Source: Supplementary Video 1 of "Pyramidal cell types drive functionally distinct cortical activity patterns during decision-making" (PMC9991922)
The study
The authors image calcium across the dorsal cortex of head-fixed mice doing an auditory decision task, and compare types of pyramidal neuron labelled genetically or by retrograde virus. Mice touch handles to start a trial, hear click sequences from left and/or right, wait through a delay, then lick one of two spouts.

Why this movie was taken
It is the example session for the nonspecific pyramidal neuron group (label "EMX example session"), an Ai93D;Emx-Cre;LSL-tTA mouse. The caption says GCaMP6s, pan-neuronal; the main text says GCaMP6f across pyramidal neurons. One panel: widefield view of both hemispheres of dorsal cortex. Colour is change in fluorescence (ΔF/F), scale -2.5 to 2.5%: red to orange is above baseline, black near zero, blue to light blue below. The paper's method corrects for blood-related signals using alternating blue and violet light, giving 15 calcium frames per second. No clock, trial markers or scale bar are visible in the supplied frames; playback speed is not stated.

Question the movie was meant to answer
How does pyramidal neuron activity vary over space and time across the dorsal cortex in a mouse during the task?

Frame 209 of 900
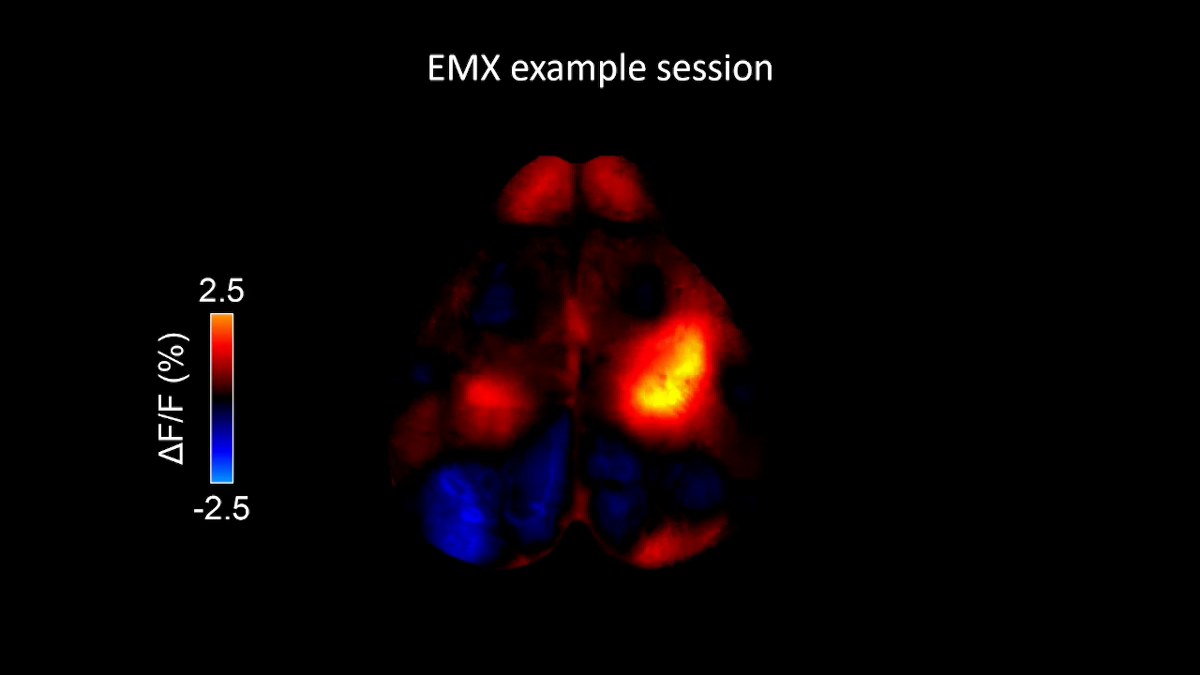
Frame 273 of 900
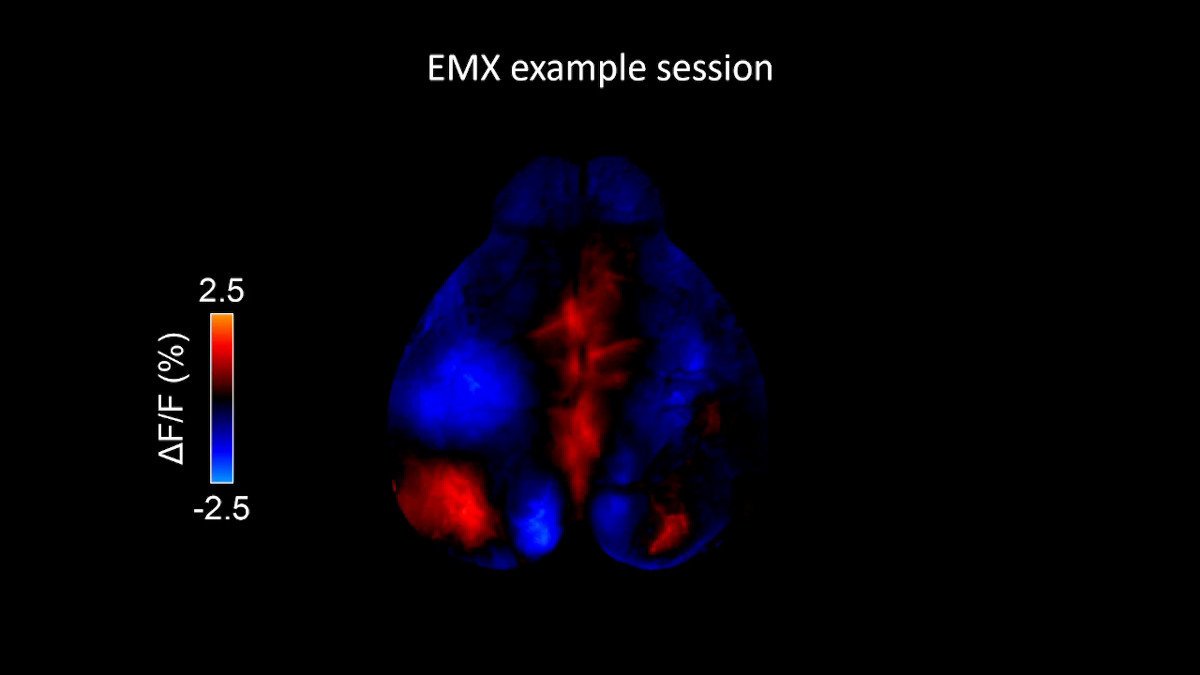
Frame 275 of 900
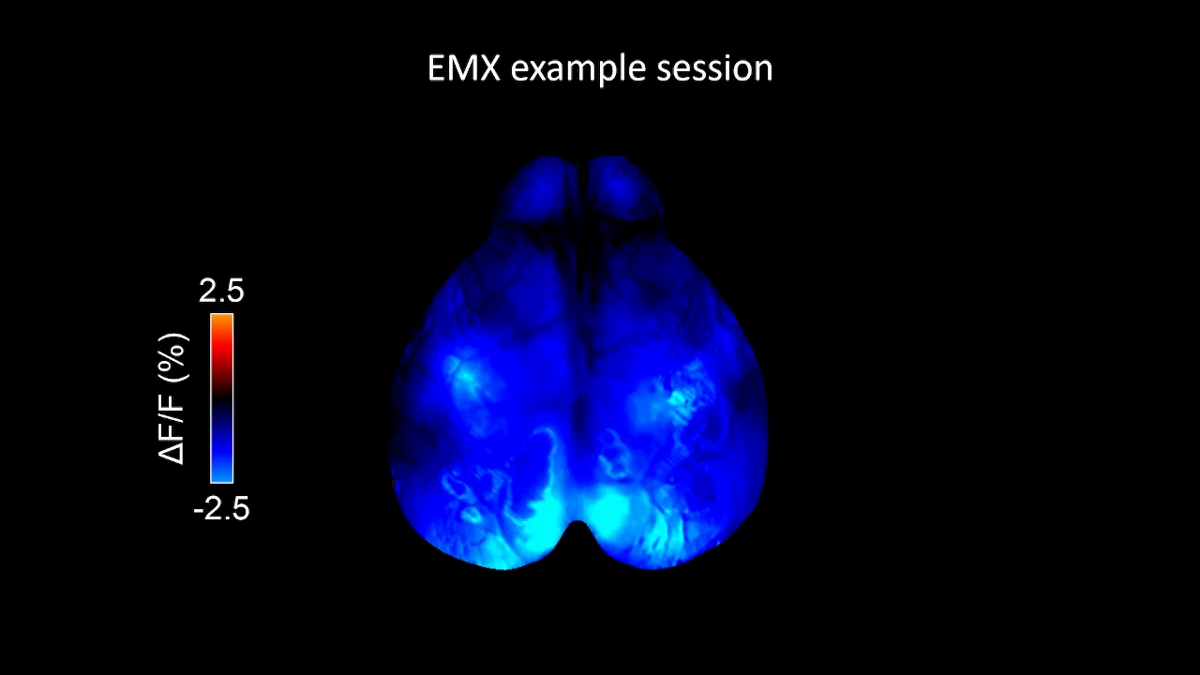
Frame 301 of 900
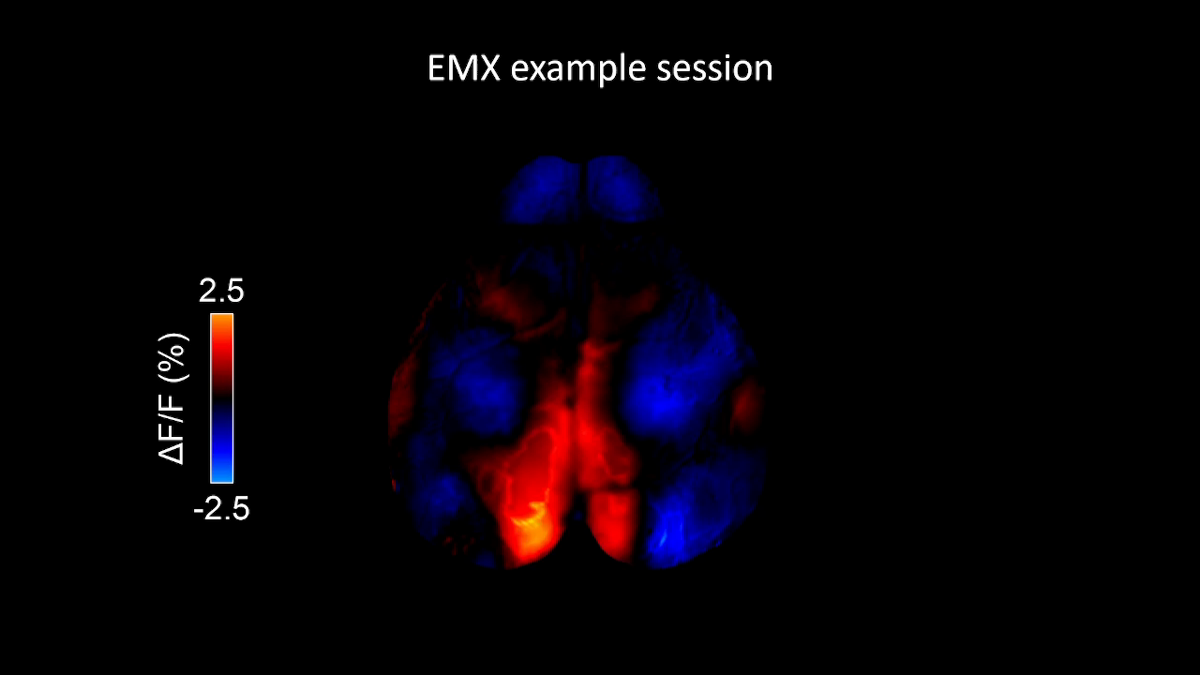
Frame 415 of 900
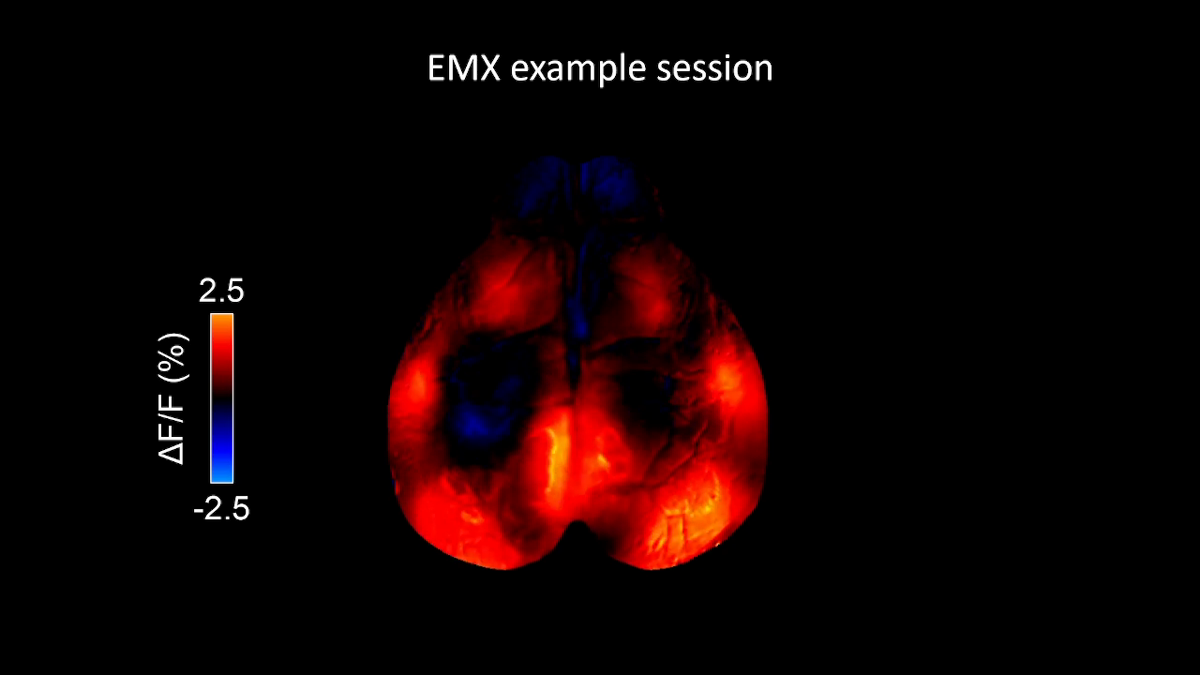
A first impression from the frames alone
Frontal motor cortex shows focal holes while limb cortex is strongly active, near the site that activates when limb cortex is low. Frames: during strong limb activity, small frontal spots stay dark or fall below baseline while surrounding cortex is near or above it (paired at 206-209, one-sided at 477, 514 and 665-668, several small ones at 873). At 52, 411-415 and 745, frontal patches in roughly the same territory are active while both limb areas are low. Exceptions: the spots are not distinct at 185, and frontal cortex is broadly active at 308 and 770. Inference: two opposed motor configurations, paw-related and probably orofacial, may suppress each other locally beneath the shared rise. This would fit a lick-related area held down until the response, but no behaviour is shown. Fixed low signal gain could explain a dark hole but not an active patch at the same place.

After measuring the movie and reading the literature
Frontal patch dims, then brightens, during each trial
In this one mouse a small frontal patch on each side became darker than its surroundings and then brighter in 5 of the 5 trials that show the later part, which matches the order of task phases the authors already plot and does not show that paw and mouth areas suppress each other.

The mouse in this movie grabs handles, listens, waits and licks. The first reader saw small frontal spots that stay dark while paw cortex is strongly active, and frontal patches in about the same place while paw cortex is quiet, and suggested mutual suppression. No behaviour times, violet channel or silencing are available, so cause and task phase cannot be tested here.

The spots are real. Comparing a frontal core with its surround gives negative contrast at the named hole frames and positive contrast at the patch frames, more clearly on the left. Mean hole and mean patch lie within about 3 bins and their local maps mirror each other, though from frames picked in advance. A fixed dim area cannot explain this: at similar global brightness the left contrast runs from -87 to +103. The dips are shallow; where the core is below baseline at frame 209 it is by about 0.2% ΔF/F.

The movie is six spliced trial segments from one mouse. Contrast goes negative in 6 of 6 and later positive in 5 of the 5 that reach that phase, strongly in 3. The course repeats across segments (mean r 0.50, none of 2,000 shuffles as high), with 1 of 14 pairs negative. Averages by time in segment resemble the EMX Initiate, Stimulus, Delay and Response maps of Fig. 3c, where the paired dip and the paired patch are both drawn. One mismatch remains: limb cortex is high in the published Delay map but low here.

Antagonism is not needed. Frontal and paw signals correlate positively, with frontal slightly ahead; after removing the global signal the relation is within the null on both sides. The deepest dip falls on strong paw activity in 0 of 6 segments, and the paw area is low at the later maximum in only 2 of 5. In favour of antagonism, only the left side shows a significant negative relation against medial frontal cortex. Blood-signal error could add to the shallow dips.

Across 3 other movies (PT, IT, CStr) the full pattern was absent at the transferred site, although patches with low paw activity did recur.

The idea is also in print: the source suggests M1 inhibition when early licks must be withheld, Esmaeili and colleagues showed orofacial suppression before delayed licking, and opposite licking and handle-pull neurons are reported by authors who argue against reciprocal inhibition. Several EMX figures stayed unopened. What remains is single-trial, sometimes one-sided versions of a published average.

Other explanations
1. Local mutual suppression of paw and mouth fields (about 10% as a real contributor). For: left frontal signal relative to medial frontal cortex is negative against paw signal (r -0.50, null -0.29 to 0.28); left contrast after removing the global mean is near the null edge (-0.38, null -0.40 to 0.30). Against: right side shows neither (-0.08; -0.19); frontal-paw correlation after removing the global mean is -0.25 L and +0.19 R, both inside the null; the deepest dip falls on strong paw activity in 0 of 6 segments. Calcium lag could blur this. Deciding test (silencing or single-unit timing) not possible here.

2. Fixed low gain, vessel or bone (under 3%): contrast changes sign at matched global signal.

3. Imperfect blood correction (about 15% for the sub-baseline part). For: dips are only about 0.2% ΔF/F. Against: focal, recurring site. Violet channel not available, so untested.

4. Aberrant Emx1/Ai93 events (under 5%): known for this genotype (PMC5604087, abstract). Event width was not measured.

5. Display colours (under 5%): contrast is a continuous measure, although clipped at peaks.

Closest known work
PMC9991922 (opened, source; nearest): Fig. 3c plots the dip and the patch averaged over EMX mice. Left as new: only single-trial overlap and one-sided cases in one session.

PMC8285666, Esmaeili 2021 (opened, passages): orofacial sensorimotor cortex is transiently suppressed and frontal cortex then active before delayed licking; suppression helps withhold early licks. Differs: the dip follows a whisker cue, not paw movement; causal tests done.

PMC10255067, 2023 (opened, passages): frontal neurons include opposite responses to licking and handle pulling; authors say their interneuron data do not support reciprocal inhibition. Differs: single units, spontaneous acts.

PMC6859494 and PMC5604087: abstracts only, not opened.

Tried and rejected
Fixed gain defect: rejected at matched global signal. Moment-by-moment frontal-paw antagonism: raw correlation positive, global-regressed correlation inside the null on both sides. Contrast by paw-activity quintile: little trend, left falls to -16 only in the top fifth, right rises to +9. Full pattern in PT, IT and CStr: not found at the transferred site. Frontal-contrast agreement between hemispheres is r 0.57. My first draft gave the dip-to-patch delay as 40-80 frames; a check gives 24-66. Lags were not converted to seconds because playback speed is not stated. Seven searches found no direct widefield match. Not run: event-width test, atlas registration, per-trial shuffle of the hole-patch overlap.

